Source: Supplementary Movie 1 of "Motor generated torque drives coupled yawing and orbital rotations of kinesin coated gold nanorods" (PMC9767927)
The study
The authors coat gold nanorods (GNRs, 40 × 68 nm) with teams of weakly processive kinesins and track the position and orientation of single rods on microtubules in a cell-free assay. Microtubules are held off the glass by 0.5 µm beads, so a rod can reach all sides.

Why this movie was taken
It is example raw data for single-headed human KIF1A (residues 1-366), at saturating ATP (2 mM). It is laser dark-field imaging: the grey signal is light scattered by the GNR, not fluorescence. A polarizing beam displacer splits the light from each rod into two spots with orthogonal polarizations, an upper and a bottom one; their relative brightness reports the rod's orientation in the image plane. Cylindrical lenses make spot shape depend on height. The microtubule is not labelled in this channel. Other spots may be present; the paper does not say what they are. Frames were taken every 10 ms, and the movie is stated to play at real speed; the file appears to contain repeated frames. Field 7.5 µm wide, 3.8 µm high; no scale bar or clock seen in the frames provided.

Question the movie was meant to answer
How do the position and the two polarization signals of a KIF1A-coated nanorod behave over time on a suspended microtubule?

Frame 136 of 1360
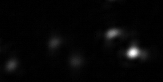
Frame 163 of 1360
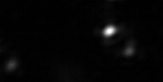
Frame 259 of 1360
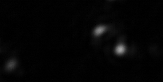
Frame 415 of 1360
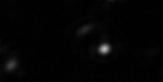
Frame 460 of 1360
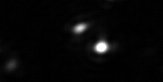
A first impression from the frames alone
The one-way polarization loop is more than simple circling predicts: the same ratio occurs at two very different total brightnesses. Seen: the two signals are comparable twice per cycle, once very bright (frames 460, 466, 622, 1015, 1255) and once very dim (233, 350, 523, 1138), with upper dominance between bright and dim and bottom recovery between dim and bright. Geometry: a rod held at a fixed angle to a straight microtubule lying in the image plane has the same in-plane projection when tilted up or down. Its signals would therefore retrace a line during a full turn, just as rocking does. A directed loop needs a broken symmetry: a microtubule inclined out of plane, height- or tilt-dependent scattering, or a rod that changes its angle on its tethers. This corrects my summary, which treated one-way order as evidence for winding over rocking: coupled rocking in two directions could also trace a loop. The loop area may instead carry the sign of tilt, and so help give handedness.

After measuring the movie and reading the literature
Nanorod's brightness loop is the assay's angle readout
As one motor-covered gold rod travels along a microtubule, its two polarized images brighten and fade in a repeating one-way loop; the loop is real, but the paper plots it, and its assay is calibrated to use such loops to read the rod's angle.

Not testable here: how a rod of known tilt scatters under this near-grazing light, and whether the rod yaws or pitches. The loop is seen; its cause is inferred, from one rod.

The rod carries many single-headed KIF1A motors and travels about 5.4 um along a suspended microtubule at about 0.40 um/s. Its two polarized images behave as the first reader described. Six of six complete cycles loop in the same direction, 7.9 net turns in all. The signals become equal once bright, on the way from bottom-dominant to upper-dominant (8 of 9 such crossings), and once 3-5 times dimmer on the way back (9 of 9). The exception is a brief reversal in the dim state at frames 1156-1180. Clipping is not the cause: the first three bright crossings are unclipped, and the winding survives without clipped pixels. One turn per about 0.69 um agrees with the paper's polarization pitch.

The geometric argument is sound as far as it goes. A rod at a fixed angle to a level microtubule, excited only in the image plane, collapses to a line in my model. The authors make the same argument with their no-yaw model and a kinesin-1 control.

But the loop is the assay's intended readout. Total brightness depends on in-plane angle, so one ratio at two brightnesses means two perpendicular orientations. Fig. 1d produces such a loop from beads and a rotating polarizer, and Fig. 2b plots it for this rod with an ellipse fit. The authors conclude that the rod turns 180 degrees about its short axis per helical turn. Tilt and height effects are not required, and the AMP-PNP control argues against height.

Loop sign as a guide to helix handedness is not supported: paths are described as left-handed, yet rotations run clockwise, counterclockwise or oscillate, and inferred yaw is clockwise in 8 of 13 KIF1A rods and 5 of 13 ZEN-4 rods.

Several measurements go against a pure in-plane code. The bright level is not constant, rising from about 19k to 29-36k. Spot separation and shape vary with loop phase. A fixed-angle rod with a vertical exciting field fits slightly better than the published formula, rms 0.079 against 0.093, though with three more parameters and a poorer loop shape. The calibration turns a polarizer in the detection path, so it does not test this, and the authors say pitch and yaw cannot be distinguished. I put that alternative at a little under one in five. The finding is real, ordinary for this assay and already published.

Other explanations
1. Fixed-angle rod circling, with tilt-sensitive excitation (about 0.2). Illumination is circular and near-grazing, so the exciting field may have a vertical component. The bead calibration turns a polarizer in the detection path and does not test a tilted rod. For: rms 0.079 against 0.093; would lock polarization and helix periods 1:1 without a separate yaw rate. Against: three more parameters, a double loop unlike the data (area 0.40); kinesin-1 rods show no one-way rotation, though only one trace is shown, spanning little more than one helical turn. Y-total correlation (joint r -0.35, upper -0.50, bottom -0.19) is in the direction this model allows, but too exposed to spot-shape bias to decide.
2. Height-dependent detection (<0.03). An AMP-PNP-held rod over an apparent Z of +/-200 nm hardly changes ratio or total (one rod); the movie needs a 3-5 fold change.
3. Saturation (<0.02). Loop present in unclipped cycles.
4. Microtubule inclined out of plane (<0.05 as sole cause). It would have to act over 5.4 um while the path curves in plane. Inclination not measured.
5. Coupled two-axis rocking (about 0.05). It would have to keep one direction for about eight turns while advancing about 0.69 um per turn. Not excluded by a direct test.

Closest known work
PMC9767927 (opened): the source paper and nearest result; same rod, same loop, same plot, same no-yaw argument. Left as new: only that the loop continues for the rest of the movie, and an untested question about tilt-sensitive excitation.
PMC5638882 (opened by keyword passages): nanorod cargo tracked in x, y, z plus azimuth and elevation by parallax-DIC in cells, including a twister-like motion proposed along a microtubule. Similar goal; different optics, no two-spot loop in the passages read.
PMC12168617 (not opened, abstract opening only): dark-field polarimetry with a dipole model gives nanorod orientation; not motors.

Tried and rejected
Saturation: rejected by unclipped cycles and by refitting without clipped pixels. Repeated frames: none in the kept set; frames between kept ones were not decoded. Height: rejected as main cause on the paper's control, not on my own measurement. Sideways position and spot shape as a test of yaw against tilt: correlations were weak and differed between the spots, so no claim. Curve-shape fitting: cannot separate yaw from vertical excitation; the lower rms belongs to the rival. A first fitting run returned no output and was repeated in smaller form. Four searches found no other paper with this loop on a motor-driven rod.

